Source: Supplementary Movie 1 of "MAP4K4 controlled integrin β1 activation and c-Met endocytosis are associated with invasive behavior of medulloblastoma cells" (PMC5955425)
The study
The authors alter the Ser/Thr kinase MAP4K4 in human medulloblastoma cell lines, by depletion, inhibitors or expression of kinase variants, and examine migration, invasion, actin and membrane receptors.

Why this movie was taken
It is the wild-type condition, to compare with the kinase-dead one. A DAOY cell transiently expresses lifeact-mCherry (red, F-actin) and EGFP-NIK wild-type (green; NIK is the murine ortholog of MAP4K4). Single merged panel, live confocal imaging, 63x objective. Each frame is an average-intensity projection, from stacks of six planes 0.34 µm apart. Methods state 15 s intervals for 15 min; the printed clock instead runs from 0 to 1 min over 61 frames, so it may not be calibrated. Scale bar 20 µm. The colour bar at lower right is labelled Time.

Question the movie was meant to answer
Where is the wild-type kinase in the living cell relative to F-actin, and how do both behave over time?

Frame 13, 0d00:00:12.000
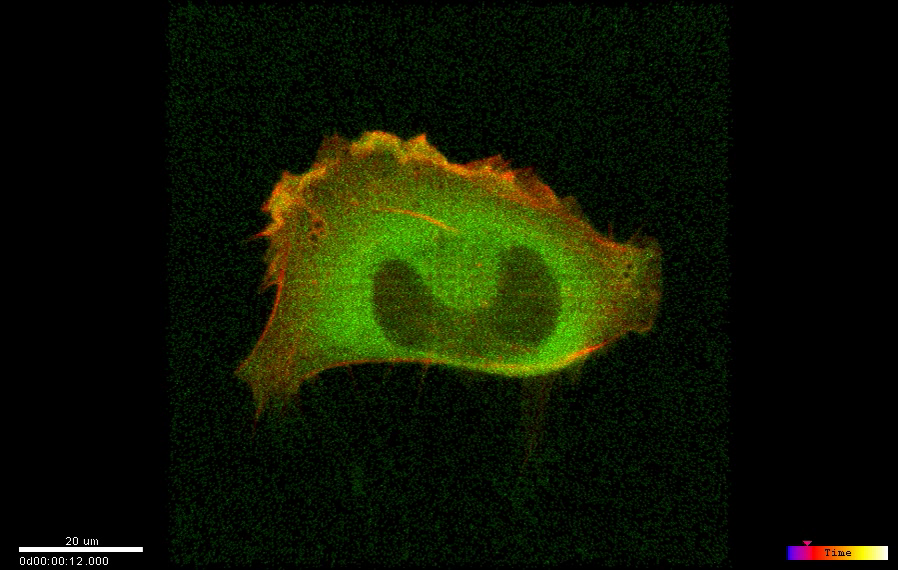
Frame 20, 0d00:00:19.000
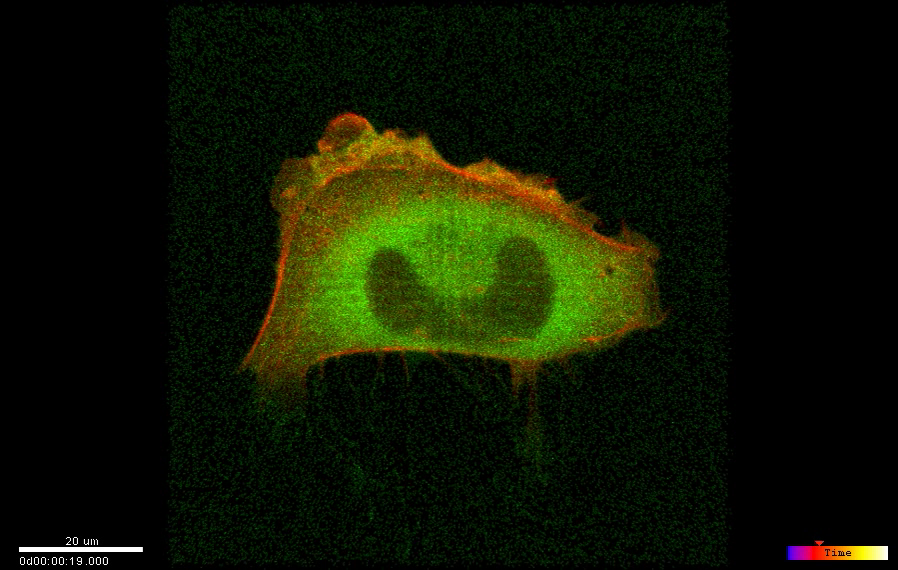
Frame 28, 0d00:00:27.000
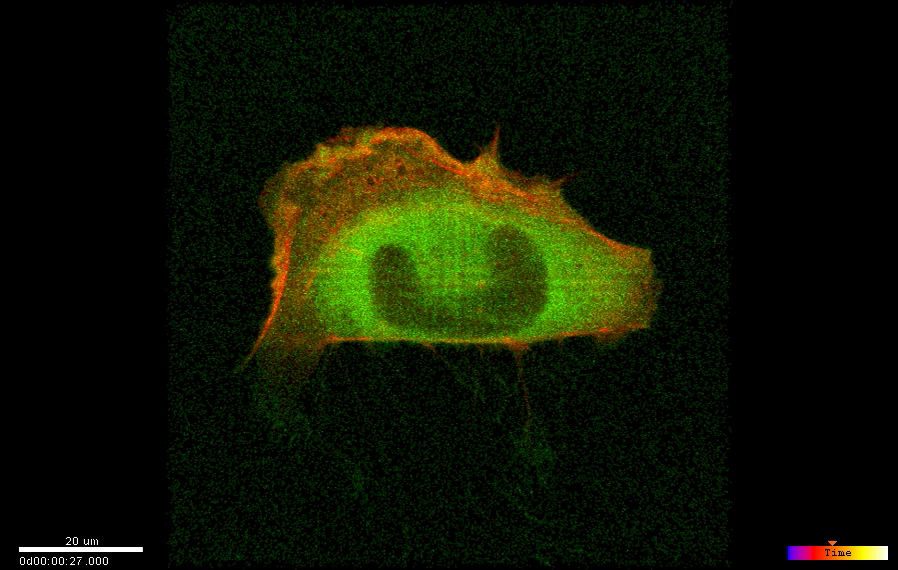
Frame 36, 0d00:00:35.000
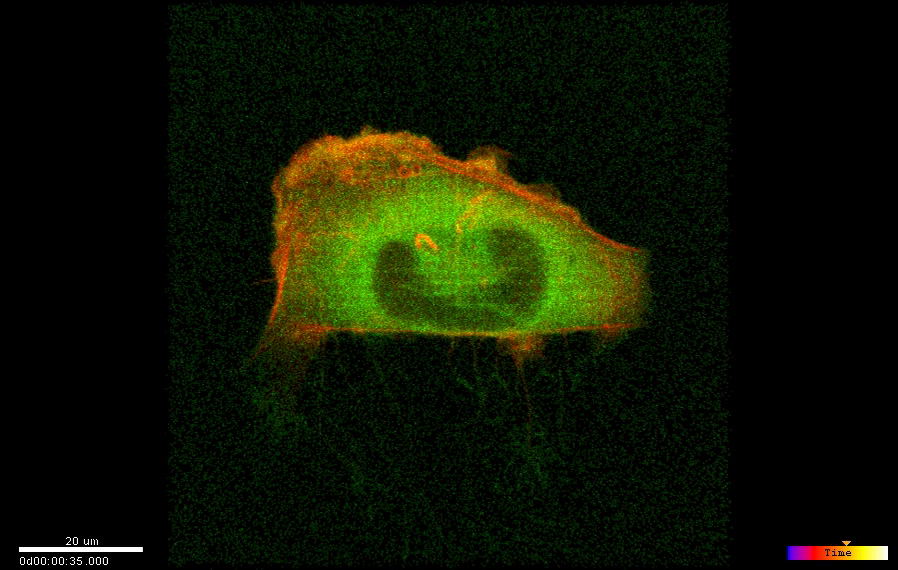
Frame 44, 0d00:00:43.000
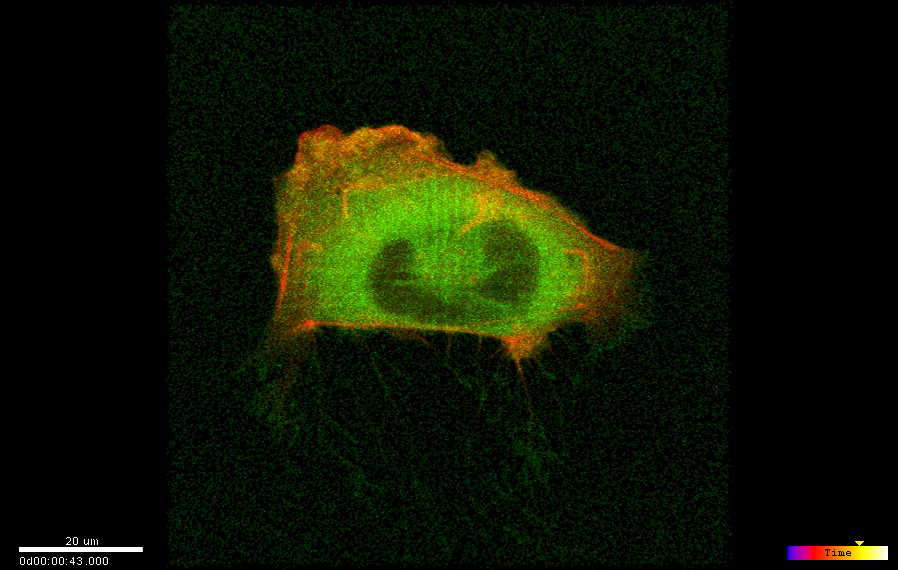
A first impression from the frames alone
EGFP-NIK stays in a lifeact-poor web of fibres and patches after the cell leaves. Seen: kinase signal traces long branching fibres and mesh-like patches where lifeact is faint or absent, concentrated where the cell had been attached. The notes estimate a kinase-to-lifeact ratio severalfold above the cell interior. Known: the notes cite tagged MAP4K4 on retraction fibres in A431 cells. Inference: evenly trapped cytoplasm would not give this ratio, so the kinase may stay bound to membrane or adhesion remnants, possibly including migrasomes. This would make shed membrane a route by which a migrating tumour cell deposits the kinase.

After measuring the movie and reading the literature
Retreating tumour cell leaves kinase-rich, actin-poor threads behind
In two filmed brain-tumour cells, one with the normal and one with the inactive kinase, threads left on the glass as the edge pulls away show more tagged kinase relative to actin than the cell does, but whether the kinase is bound there or just trapped was not tested.

The test that would settle this finding is missing: no cell with EGFP alone, or with a membrane marker, was filmed. What follows is firm about what is left behind and open about why.

When the rear of this medulloblastoma cell lets go of the glass, it leaves long threads and branching nets where it was anchored. The first reader said these carry the tagged kinase but little actin label. In this cell that holds at 4 of 4 footprints, with corrections. Frame averaging makes the web plain, including a patch already outside the cell at the start, and it does not drift.

Actin label is not absent: straight fibres near the cell carry it, and just over half of the kinase-positive pixels show it. Weak red is also clipped by the display, inflating raw ratios. After correction the kinase-to-lifeact ratio is 2.3 to 6.4, against 0.6 at the cell edge and 1.55 deep inside. Choosing pixels by red instead of green lowers it to 2.2 to 5.5, and all vacated ground gives 2.55, still above the cell. At equal red and distance, rear structures are greener than front ones in 32 of 43 frames.

At the tail both labels drop as the cell body leaves; then green holds while red fades, and the ratio climbs from 0.8 to 6. An ageing retraction fibre whose actin dismantles while its membrane stays stuck would behave so.

The one kinase-dead cell leaves similar remnants, greener with distance, though only 1.8 when selected by red. Activity is therefore not required in that cell.

Is the kinase bound to membrane? That is inference, at 0.55. Nuclear red suggests actin-free cytosol could reach about 3.4 here and 2.0 in the kinase-dead cell. Two of four footprints, the unselected ground and the red-selected kinase-dead remnants lie below these bounds; only the old patch clears its bound under both selections. Trapped cytoplasm is a serious rival. Shedding, migrasomes and delivery were not seen; the late green rise also affects the old patch.

The passages read in the source paper describe the leading edge and vesicles; Figure 4A crops the rear away, and the reagent list shows no EGFP-only control. Tagged MAP4K4 on retraction fibres and cell rear is already published in A431 cells. What is left as new is persistence as lifeact fades, and remnants with the inactive kinase, from one cell each. EGFP alone, a membrane-anchored EGFP and a mutant lacking the CNH domain would decide it.

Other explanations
1. Trapped cytoplasm: soluble EGFP-NIK remains while lifeact falls with its F-actin. For: the cytosol bound (about 3.4) covers 2 of 4 footprints and unselected vacated ground. Against: old patch 5.5-6.5, green-selected tail 5.2, kinase-dead distal remnants 4.9. The bound itself is rough. Not excluded; 0.40.
2. Display or codec artefact. For: clipped red inflates raw ratios about 1.2-1.5 fold. Against: contrast survives correction, independent masks and matched red (32 of 43 frames), and the web is structured and stable. As sole cause, 0.04.
3. Faster mCherry bleaching in isolated remnants. Against: whole-cell red and green totals fall alike, 16% and 19%. Remnants not testable separately; 0.07.
4. Autofluorescent matrix or debris. Against: three of four footprints appear only where the cell was; the old patch predates the movie and its origin was not seen; 0.04 overall.
5. Migrasomes or shed vesicles. For: patches at branch points. Against: no round growing vesicle or severed fibre resolved, no marker; 0.12.
6. Active delivery of kinase. For: green rises late (old patch 15 to about 22). Against: several footprints brighten late, as a focus shift would give; 0.06.
These are not all mutually exclusive.

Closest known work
Nearest, PMC10300198 (opened): eGFP-MAP4K4 localises to retraction fibres and cell rear in A431 cells (text and legend of Fig S6A,B; image not seen); MAP4K4 inhibition reduces retraction fibre number and length; junction recruitment is kinase-independent and needs the CNH domain. Same: tagged kinase on retraction fibres. Left as new: persistence for minutes as lifeact fades, the ratio with distance, and kinase-dead protein in remnants, in one DAOY cell each.
PMC9774001 (opened): review; MAP4K4 and moesin in adhesion turnover and tail retraction; no remnants in passages read.
PMC11473597 (opened): migrasome review; integrin-positive foci at fibre branch points and tips. Similar geometry; no MAP4K4 in passages read.
PMC10397319 (opened): PI(4,5)P2, Rab35, integrin alpha5 at migrasome formation sites; a different peripheral protein retained there.
PMC5674152 (abstract only): integrin-ECM pairing in migrasome formation.

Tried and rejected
Lifeact absent from the web: rejected, 56% of green pixels have red.
Raw ratio of 7-10: reduced by correcting clipping and again when not selecting on green.
First matched-red control compared front and rear without matching distance; the distance-matched version is weaker, 32 of 43 frames.
Kinase activity as a requirement: not supported, 1 of 1 kinase-dead cell shows remnants.
Late green rise as delivery: not accepted, the old patch brightens too.
Whole-cell differential bleaching: not seen.
Saturation and repeated frames: at most about 1.1% saturated in-cell pixels (kinase-dead red), no duplicate frames.
Searches for MAP4K4 with migrasomes or left-behind membrane found no direct match.

